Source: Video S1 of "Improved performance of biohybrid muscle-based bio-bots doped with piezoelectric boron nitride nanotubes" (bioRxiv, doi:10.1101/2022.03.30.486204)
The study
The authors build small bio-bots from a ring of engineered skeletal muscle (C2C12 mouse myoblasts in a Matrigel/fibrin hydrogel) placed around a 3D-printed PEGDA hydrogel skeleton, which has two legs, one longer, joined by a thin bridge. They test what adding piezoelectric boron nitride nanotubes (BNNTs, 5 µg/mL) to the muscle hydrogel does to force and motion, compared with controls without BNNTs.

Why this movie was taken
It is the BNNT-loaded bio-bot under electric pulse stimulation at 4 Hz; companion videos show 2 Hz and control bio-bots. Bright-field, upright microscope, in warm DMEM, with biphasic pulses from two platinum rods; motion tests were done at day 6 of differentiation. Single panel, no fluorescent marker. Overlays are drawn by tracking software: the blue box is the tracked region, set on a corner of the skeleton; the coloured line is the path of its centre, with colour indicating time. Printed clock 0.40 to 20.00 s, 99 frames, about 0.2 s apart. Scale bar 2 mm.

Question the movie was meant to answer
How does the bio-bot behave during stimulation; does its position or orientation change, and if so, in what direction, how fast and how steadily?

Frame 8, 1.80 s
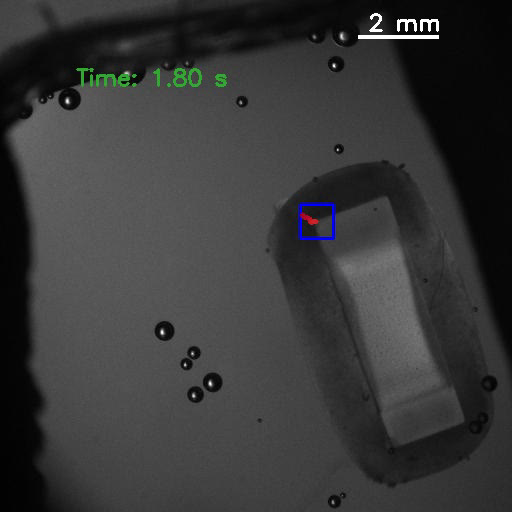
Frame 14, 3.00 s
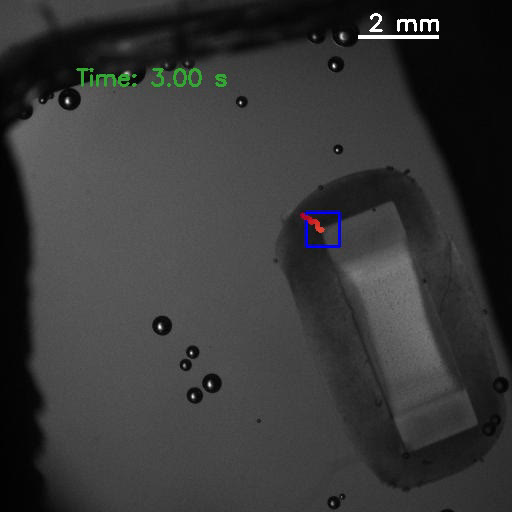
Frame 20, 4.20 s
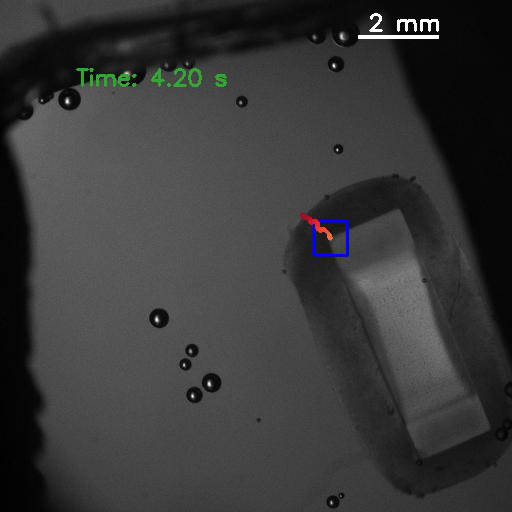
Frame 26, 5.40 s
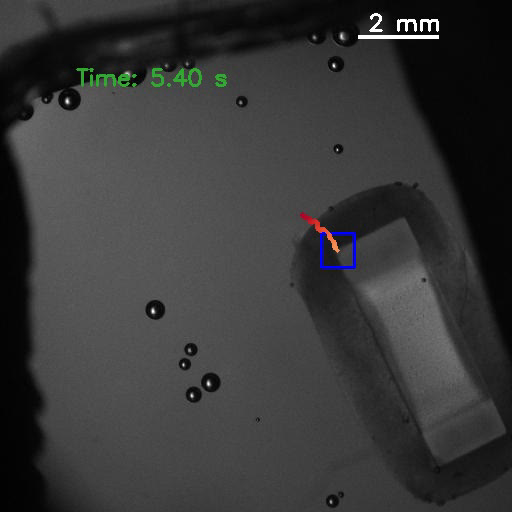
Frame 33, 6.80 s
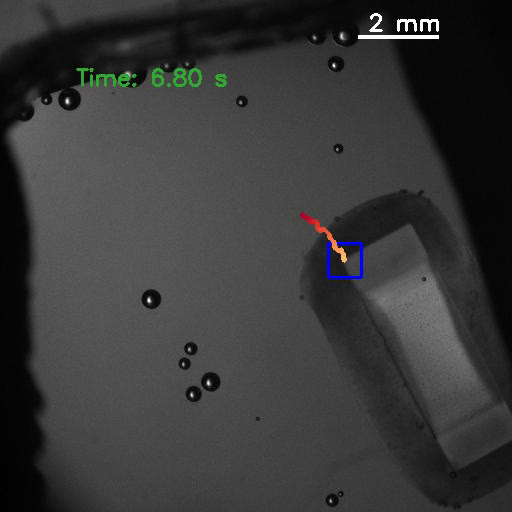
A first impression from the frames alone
Turning is tied to distance travelled, so the bot behaves as a circle walker. Using the cumulative turn and path in the notes, the bot turns about 5.4 degrees per mm by 8 s, 5.5 by 13 s and 5.6 by 15.2 s. This gives an arc of roughly 10 mm radius for most of the run, although the first 1.4 s adds travel without net turn. In the slow spell, travel and turn falter together. That coupling points to one cause built into each step (inference), such as a left-right difference in muscle pull or foot friction, rather than a separate torque from flow or attraction, which should keep turning the body while it stalls. The turn is also toward the limb of the ring that carries the crease, which makes a structural handedness plausible but unproven.

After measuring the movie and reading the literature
Muscle robot turns, but not in one circle
One muscle-powered walking robot, described as moving straight, turned about 30 degrees in 20 seconds while sliding obliquely to its long axis, and its turn per millimetre rose about five-fold, so a single fixed circle does not describe it.

The deciding tests, a wide dish, a remounted ring or a stopped bot, cannot be run from these movies. What can be tested speaks mostly against the finding's strong form.

The bot does turn. Registration of the skeleton gives 31 deg anticlockwise while its centre is displaced about 4.6 mm; a separate edge fit gives 30.4 deg. The authors call this example 'completely directional' and say rotating bots were left out.

The steady ratio is partly an effect of accumulation. In successive blocks the bot turns 2.3, 6.2, 7.1, 6.2, 6.2, 5.4 and 12.6 deg per mm. The middle of the run is fairly steady, as the first reader said; the ends are not. Distance and time cannot be told apart because speed is nearly constant. In the slow spell speed falls 32% and turn rate 27%, which favours coupling, but when speed recovers turning doubles.

A circle walker must bend the path of every body point as much as it turns its body. Over frames 14-62 the centre bends 0.4 times as much, outside the range of a simulated walker. Over frames 14-99 it bends 1.3 times as much, also outside, though by then the centre is off screen. So the path does swing overall, at the wrong times for one fixed arc.

The companion movies limit the claim. All four movies show net turning, three anticlockwise and one clockwise. Only S1 travels strongly oblique to its axis; S2 is 12-15 deg off, S3 and S4 within 7 deg. S2 behaves almost as a circle walker (1.12-1.20), S3 turns too little to test, and S4 misses the circle over a turn of only 4.6 deg. The departure is therefore clear in one of four.

An asymmetry of the walker with shifting contact is the likeliest cause (inference, about 0.6). Yaw comes in strokes, but these are not shown to follow the stimulus. An outside influence may explain the late doubling, which follows the leading end's passage under the dark border. A free bubble drifted about 4 mm, roughly opposite to the bot, while a nearby bubble group hardly moved. Muscle, foot and crease are not separated.

The paper stores one tracked point and fits a straight line; Figure 4 plots no heading. The nearest opened work is the source itself, which already names rotation and its probable cause. What is left is a heading measurement for one bot and a caution about one-point tracking. Two key predecessors could not be opened.

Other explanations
1. Strict circle walker of about 10 mm radius (the finding): 0.1. For: one net sense of turn, cumulative ratio near 5.5, fairly steady 6.2-7.1 deg/mm over frames 15-71, shared slowdown, near-circle behaviour in S2. Against: slopes of 0.40-0.43 at the centre over frames 14-62 and 1.3 over frames 14-99, both outside the null, and the late doubling.

2. External steering by dish edge, tape, contact, local flow or field: 0.25, mainly for the late doubling. For: the doubling comes after the leading end passes under the dark border; bubbles ride on the ring; Figure S5 shows tape, electrodes and a second bot in the dish; one free bubble drifted about 4 mm, up and left, by frame 60, so forces at the surface exist. Against: that drift is roughly opposite to the bot's travel, and a nearby bubble group moved under about 0.4 mm in the run; the bot already turns in the open.

3. Tracking artefact: under 0.05 for the turn. For the late path of the centre it is a real concern: 1 deg of angle error shifts late direction by roughly 5 deg.

4. Time-locked turning: not separable from distance-locked.

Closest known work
Nearest opened: the source preprint, 10.1101/2022.03.30.486204 (passages). Same: rotation occurs in these bots and is put down to inhomogeneity. Left as new: a heading measurement for the bot shown as directional.
PMC5476614 (opened, passages): skeletal-muscle bio-bots and lifetime; passages returned for rotation, turning and direction held no comparable measurement.
PMC13661182 (opened, passages): review of wireless control; steering by deliberately selective stimulation, not unintended turning.
PMC4822586 and PMC4104884, the likely key predecessors, are not in the open collection, so novelty against them is untested. From memory only, the first shows steering by stimulating one side of a muscle ring.
Searches gave no paper on heading against distance in such bots.

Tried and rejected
A single reference and sparse re-anchoring lost the skeleton late; values discarded. Reading the 7.3-frame yaw wobble as an aliased 4 Hz beat was not adopted: S2-S4 suggest a true frame rate near 5.3 or 3.2 per s, which does not give that period. A general claim of crabbing with heading decoupled from travel was dropped after the companion movies: S2 is near a circle, S3 and S4 walk along their axis. 'No surface flow' was dropped because one bubble drifts about 4 mm. The crease cannot be tested with one bot.

